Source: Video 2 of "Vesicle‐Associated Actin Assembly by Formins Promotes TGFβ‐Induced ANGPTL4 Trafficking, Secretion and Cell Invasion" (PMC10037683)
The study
The authors use MCF10A human breast epithelial cells stimulated with TGFβ to ask whether FMNL2, a protein that nucleates and elongates actin filaments, plays a part in cell invasion and in the intracellular transport and secretion of ANGPTL4. They compare wildtype cells, FMNL2-knockout cells, knockout cells re-expressing FMNL2 variants, and drug-treated cells.

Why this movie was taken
It is the FMNL2-knockout (CRISPR/Cas) example, the counterpart of a wildtype movie (Video 1), from the live-imaging set used to track individual vesicles. The cell was treated with TGFβ for 24 h and transfected with ANGPTL4-mCherry (red, ANGPTL4-containing vesicles) and actin-chromobody SNAP (white, a nanobody probe for endogenous actin). Super-resolution structured illumination microscopy (SIM), 37 °C, single panel. The printed clock (m:ss) runs from 0:00 to 1:27. Scale bar 10 µm.

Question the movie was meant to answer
How do ANGPTL4-containing vesicles behave over time in a TGFβ-treated cell that lacks FMNL2?

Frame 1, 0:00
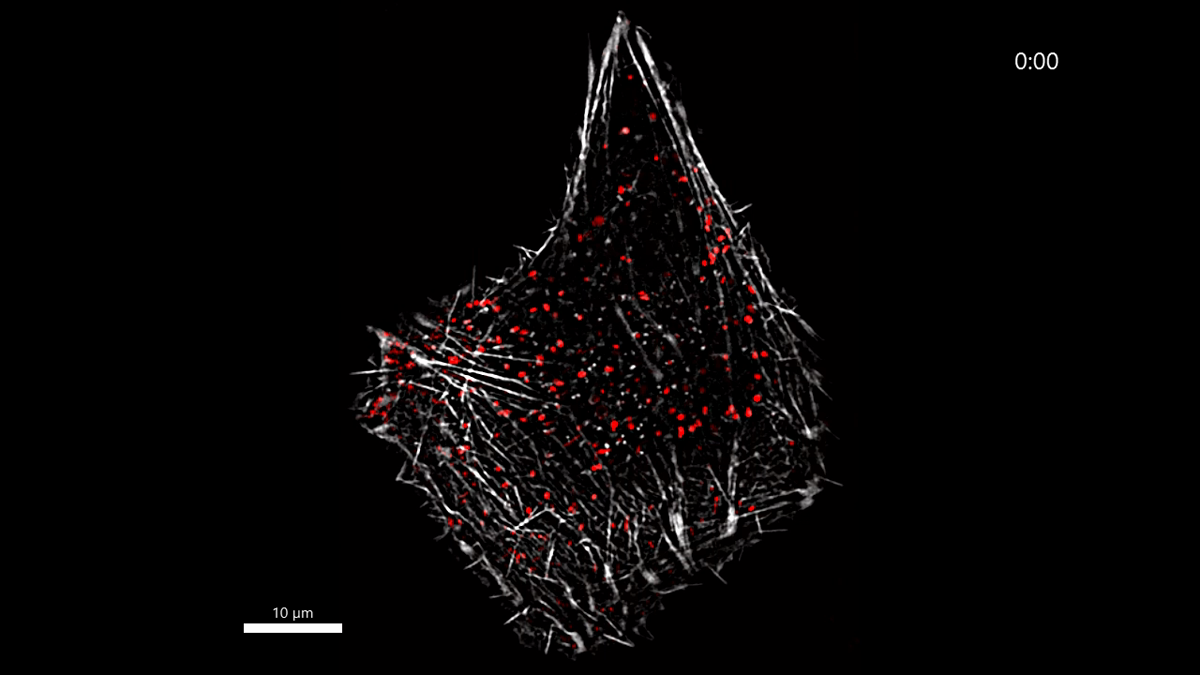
This MCF10A breast epithelial cell has had 24 h of TGFβ, which in these cells is known to drive an EMT-like, invasive program and to induce secreted factors such as ANGPTL4. Secretory cargo normally leaves the Golgi in carriers that travel long distances on microtubules, then cross or use cortical actin before fusing with the plasma membrane. FMNL2 elongates actin filaments and could supply tracks or a local push for that journey; here it is deleted, so the movie asks how ANGPTL4 carriers move without it.

The cell is still spread and polarised, drawn into a narrow process at one end and broad at the other. The actin chromobody shows that it builds plenty of filaments without FMNL2: stress-fibre bundles along the concave edges of the process, a fan converging on a side protrusion, a dense basal meshwork and short spikes at the margin. Small actin puncta dot the central region, possibly endocytic or vesicle-associated patches.

ANGPTL4-mCherry is packaged into well over a hundred discrete vesicles, scattered through the centre and also present in the side protrusion and along the lateral bundles. Some cargo therefore reaches the periphery, but a single frame cannot show whether these vesicles are moving, tethered or close to secretion.

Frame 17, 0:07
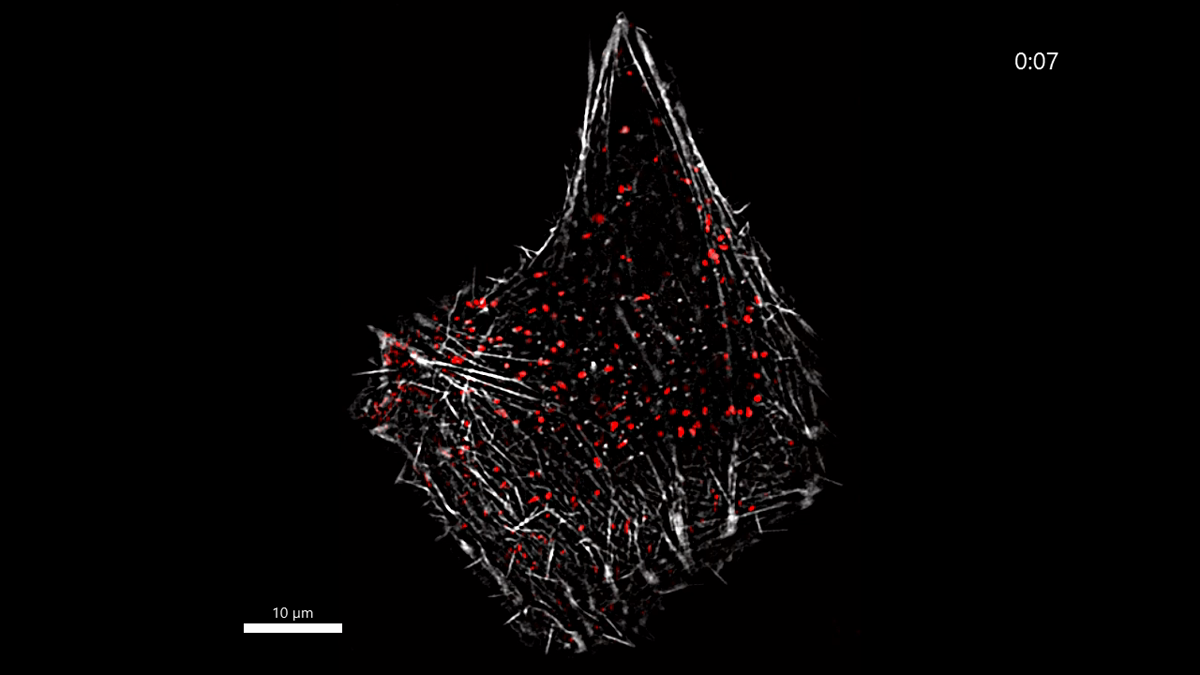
Most ANGPTL4 vesicles jitter locally rather than travel. Over these 7 s, about nine in ten of those that can be matched, including the large ones in the narrow process and along its lateral bundles, end within 0.6 µm of where they began, with no shared outward direction. These vesicles are probably tethered, caged by the meshwork or between motor engagements.

A few carriers already run. From about 0:05 an elongated carrier nearly 2 µm long slides through the lower part of the central region, just above the crowded vesicles at its lower edge, and covers about 2 µm toward the lateral bundles by 0:07. At roughly 0.8-1 µm/s it fits microtubule motors, which in other cells typically move cargo at 0.5-1 µm/s, although microtubules are unlabelled. Without FMNL2 the switch into fast transport therefore still exists; how often it happens compared with wildtype cannot be read from this cell.

The stress fibres and the fan into the side protrusion hold their arrangement, as expected for crosslinked, contractile bundles. The central actin puncta rearrange, fitting small, short-lived or mobile assemblies. At the protrusion tip, ANGPTL4 signal turns from distinct spots into finer, dimmer fragments; vesicle movement, focus or SIM reconstruction could explain this, so it is not evidence of secretion.

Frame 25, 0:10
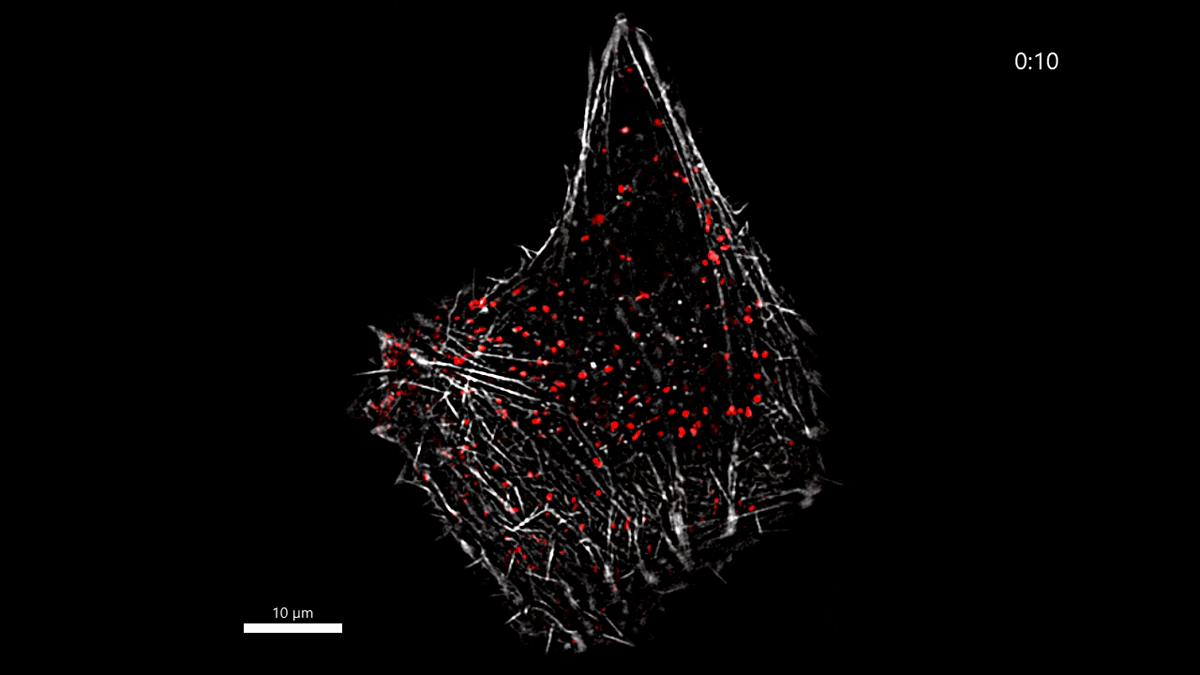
More ANGPTL4 vesicles now make directed runs while most stay caged. One vesicle in the basal meshwork moves about 2.5 µm toward the nearby cell margin. Another, near the concave edge, covers a similar distance toward the base of the side protrusion. Both moves take about 3 s and include in-between positions, giving roughly 0.8-0.9 µm/s, within the range of microtubule motors. Kinesin-driven transport is therefore plausible, though microtubules are unlabelled. Each vesicle draws out into a tubule 2-3 µm long, then shortens again at its front end, as if a motor pulled the membrane forward and the rear let go afterwards; movement during SIM acquisition may exaggerate the length.

The carrier already running through the central region slows, rounds up and stops beside a small actin clump by 0:10, so motor-like runs here are short. Two of these three runs head outward, but three cannot show whether such switching is rarer than in wildtype.

The stress fibres and the large vesicles in the narrow process hold their places, so cell contraction or drift did not carry the runners. None of the runs ends in a visible fusion event.

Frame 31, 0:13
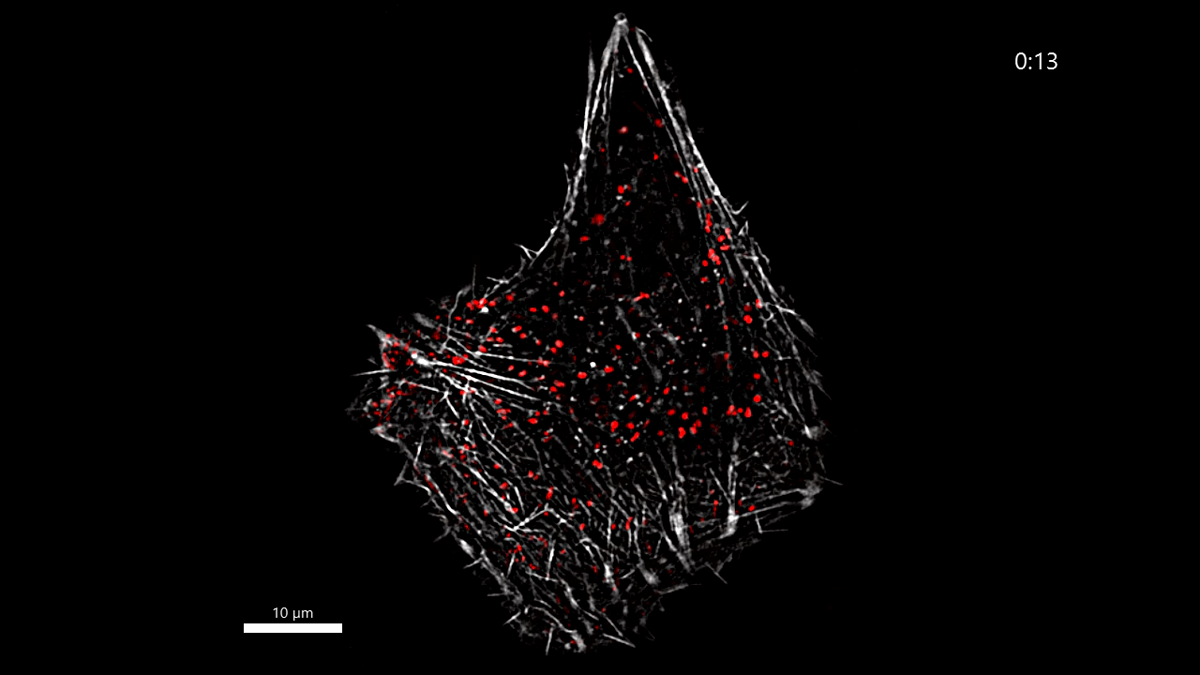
The ANGPTL4 runs fade out and most vesicles show only confined motion. The carrier near the concave edge continues toward the base of the side protrusion for about another 1 µm, but at only about 0.4 µm/s, and shortens from an elongated to a round shape before it stops; a motor that stalls or lets go would allow membrane tension to round it up. In the basal meshwork, another vesicle stretches and shifts about 1.3 µm toward the nearby margin, averaging roughly 0.5 µm/s. Short runs separated by tethering or caging fit both.

The vesicles crowded at the lower edge of the central region, and the large ones in the narrow process, end within a few tenths of a micrometre of where they began. The stress fibres and branched bundles in the meshwork persist, so track remodelling is unlikely to explain the shifts. Among the central actin puncta, the brightest stays put while dimmer neighbours change, suggesting the puncta differ in stability. No vesicle loss can be identified as secretion.

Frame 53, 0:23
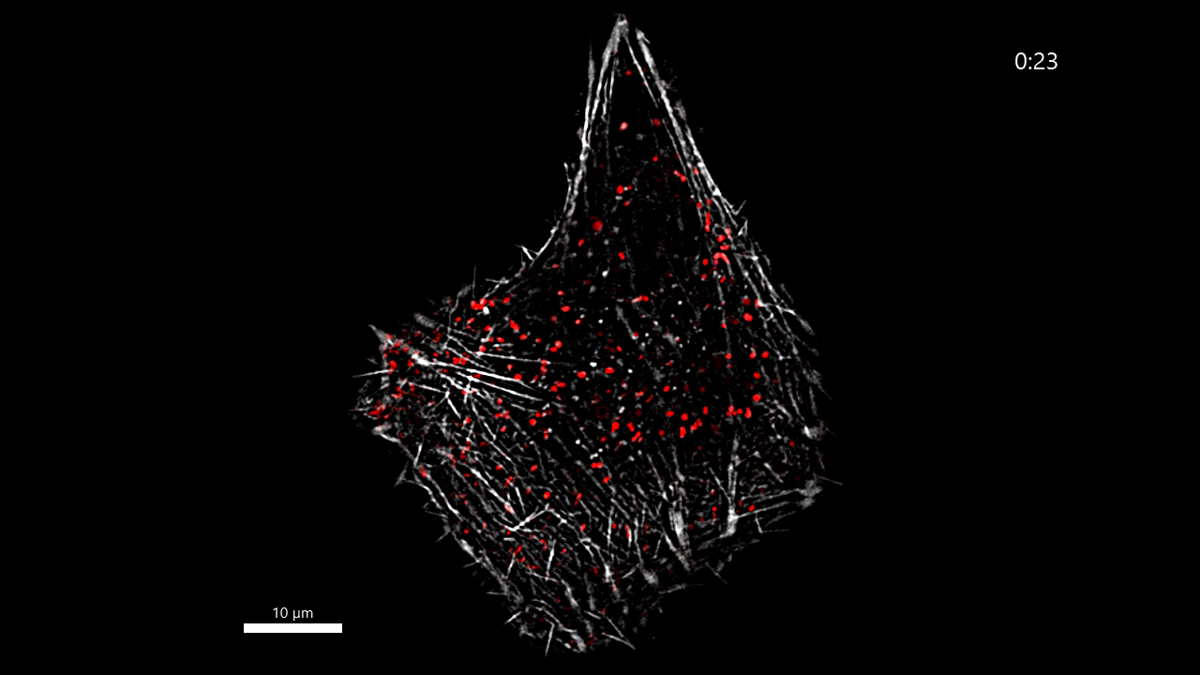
Most ANGPTL4 vesicles move very little, but they are not locked in place. Over these 10 s, about nineteen in twenty matchable vesicles end within 0.6 µm of where they began. Their spread still grows with time: the typical displacement is about 0.10 µm after 3 s, 0.12 µm after 7 s and 0.14 µm after 10 s. A rigid cage or firm tether would give a plateau; this slow growth fits vesicles creeping through a crowded meshwork, tethers that give way, or a mixture of held and slowly moving vesicles.

Vesicles between the concave edge and the fan are more restless: a neighbouring pair there changes position and outline until it can no longer be matched. Beside the lateral bundles, a cluster rearranges by up to about 1 µm into a short arc, which could be vesicles lining up or one curved carrier.

The stress fibres and fan persist, so the slow motion occurs within a stable scaffold. The brightest central actin punctum stays put but looks smaller and dimmer by the end, possibly from disassembly or a shift in focus. No vesicle loss here identifies secretion.

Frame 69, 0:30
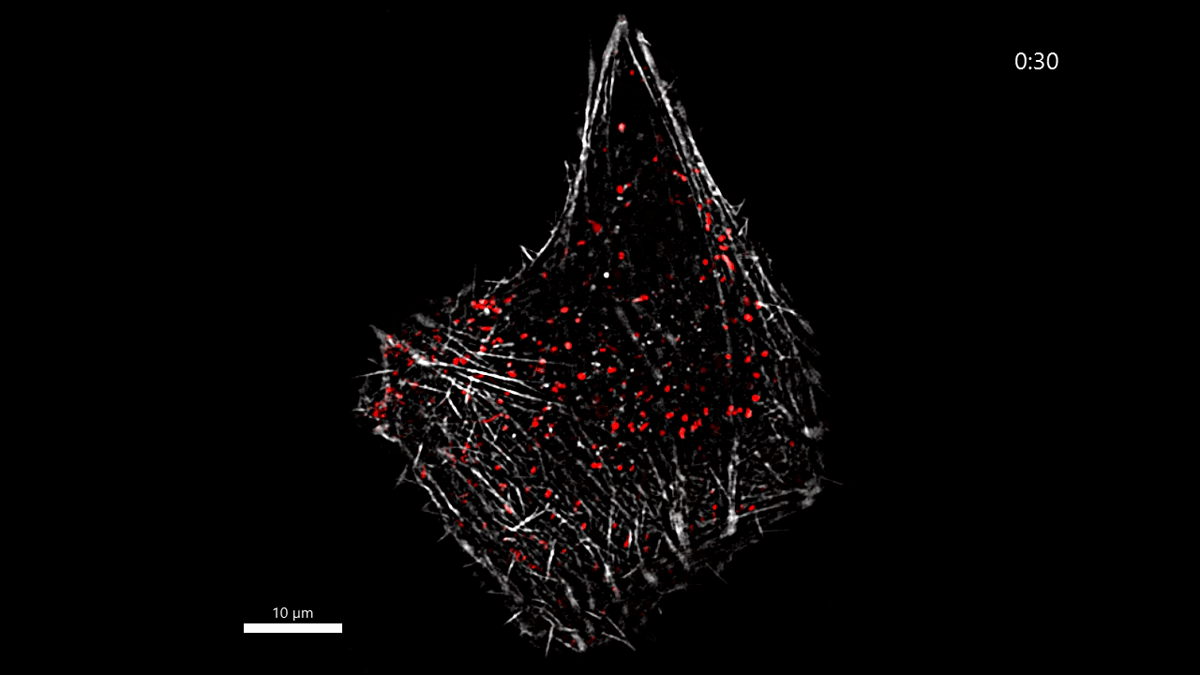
Several ANGPTL4 carriers stretch, and one joins a group, while most vesicles stay confined. Between the fan and the concave edge, one carrier draws out to about 2.5 µm around 0:28 and reaches the vesicle row at the base of the side protrusion by 0:30, having moved about 2 µm. The row therefore gains cargo, although docking or fusion within it cannot be resolved.

Just below the fan, ANGPTL4 signal draws out by 0:26 into a streak about 2 µm long, which is still near the same place at 0:30. Its persistence argues against blur from a moving vesicle and fits a tubule, although closely aligned vesicles could look the same. Beside the lateral bundles, the arc noted earlier straightens into an oblique rod, making one flexible carrier somewhat more likely.

At the upper edge of the basal meshwork, one vesicle moves past a stationary pair, about 1.9 µm in 7 s and mostly in the first 3 s. It heads away from the margin, so motor-like motion is not only outward, and its early elongation followed by rounding fits a short pull and release.

The vesicles at the lower edge of the central region and the actin bundles hold their places. No fusion event is identifiable.

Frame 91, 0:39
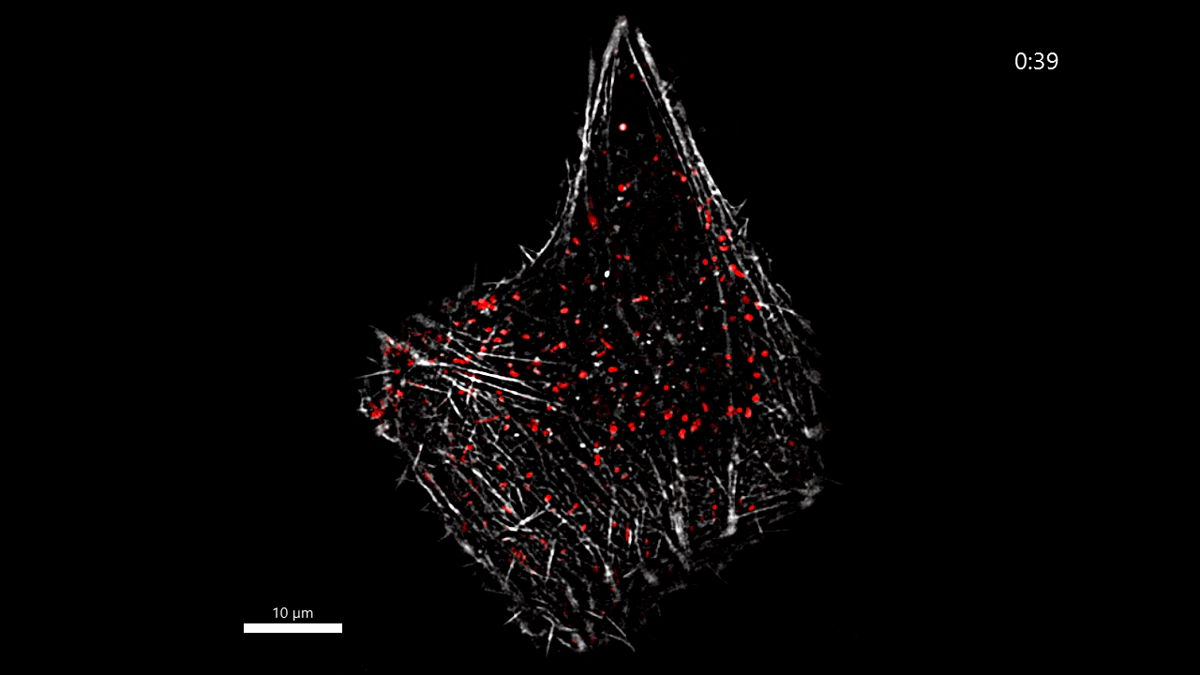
Most ANGPTL4 carriers remain confined, while one group condenses and one flexible carrier advances slowly. Where the concave edge meets the base of the side protrusion, the row of vesicles about 3 µm long, whose tail is the recently arrived carrier, draws into a knot of about 2.5 µm by 0:33 and stays compact through 0:39. The vesicles may share a tether or be gathered by motors on one track; fusion between them cannot be resolved.

The oblique rod beside the lateral bundles slides about 1.5 µm toward the cell margin and broad end, becoming shorter and thicker on the way. At about 0.15 µm/s it is far slower than the earlier runs, fitting interrupted motor pulling on one flexible carrier. The streak below the fan keeps its length and creeps only about 0.5 µm toward the side protrusion, about 13 s after it formed, favouring a stalled tubule or fixed row over a carrier in fast transit.

The large irregular vesicle in the narrow process fades, then brightens in a new shape, while signal at the protrusion tip regathers into a larger patch. Focus or deformation can therefore imitate loss, so the tip's earlier fragmentation still does not indicate secretion. The main actin bundles persist.

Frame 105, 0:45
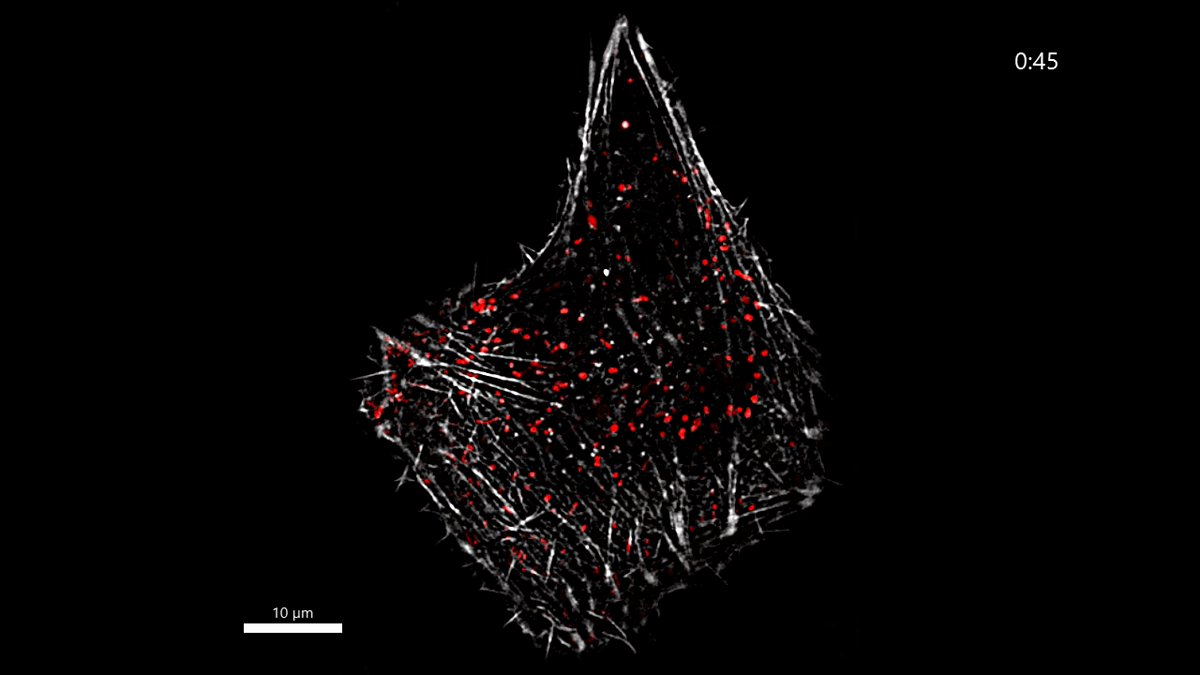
Confinement persists, and the ANGPTL4 carriers mostly change shape where they sit. The knot at the base of the side protrusion stays compact, and the streak below the fan is still in place about 19 s after forming, so both behave as anchored cargo. The rod beside the lateral bundles swings toward the bundle direction while shifting only about 0.5-0.7 µm, strengthening the case for a flexible carrier, perhaps pulled at one end. At the lower edge of the central region, a dim, thin streak appears by 0:45, possibly a tubule beginning to extend, but it is too brief to tell from a vesicle caught moving.

In the basal meshwork, ANGPTL4 signal beside a short actin bundle dims and shifts toward the margin. Sliding along the bundle or leaving focus could explain this, so it does not establish secretion. The fan and stress fibres persist while small central actin puncta keep changing, so turnover continues within a stable scaffold.

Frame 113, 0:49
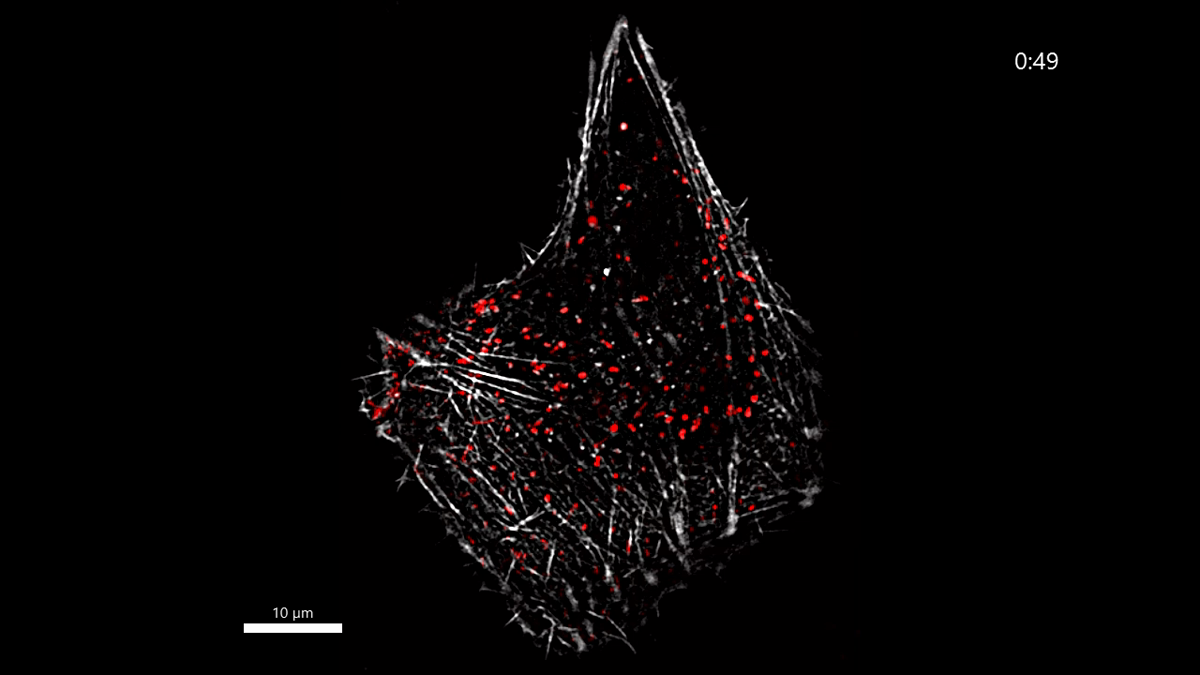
The ANGPTL4 carriers stay largely confined but keep changing shape and grouping locally. Between the inner ends of the fan's actin bundles, ANGPTL4 signal lengthens at about 0:46-0:47, then gathers into a compact cluster by 0:49. A carrier may have stretched and recoiled, or neighbouring vesicles may have converged on a shared track; their crowding prevents a choice.

Along the lower edge of the central region, two thin ANGPTL4 streaks, each roughly 1.5-2 µm long, lie among the rounder vesicles by 0:47 and are still there at 0:49. Lasting about 2 s or more, they fit narrow membrane tubules better than vesicles caught moving. The separate dim streak that appeared near there at 0:45 shortens to a spot, so it shows no continued tubule extension.

The streak below the fan is still about 2.5 µm long about 23 s after forming, though its protrusion-side end has begun to turn along a neighbouring actin bundle. The large irregular vesicle in the narrow process rounds up. The persistent stress fibres make cell-wide contraction an unlikely cause. No long outward run or identifiable secretion occurs.

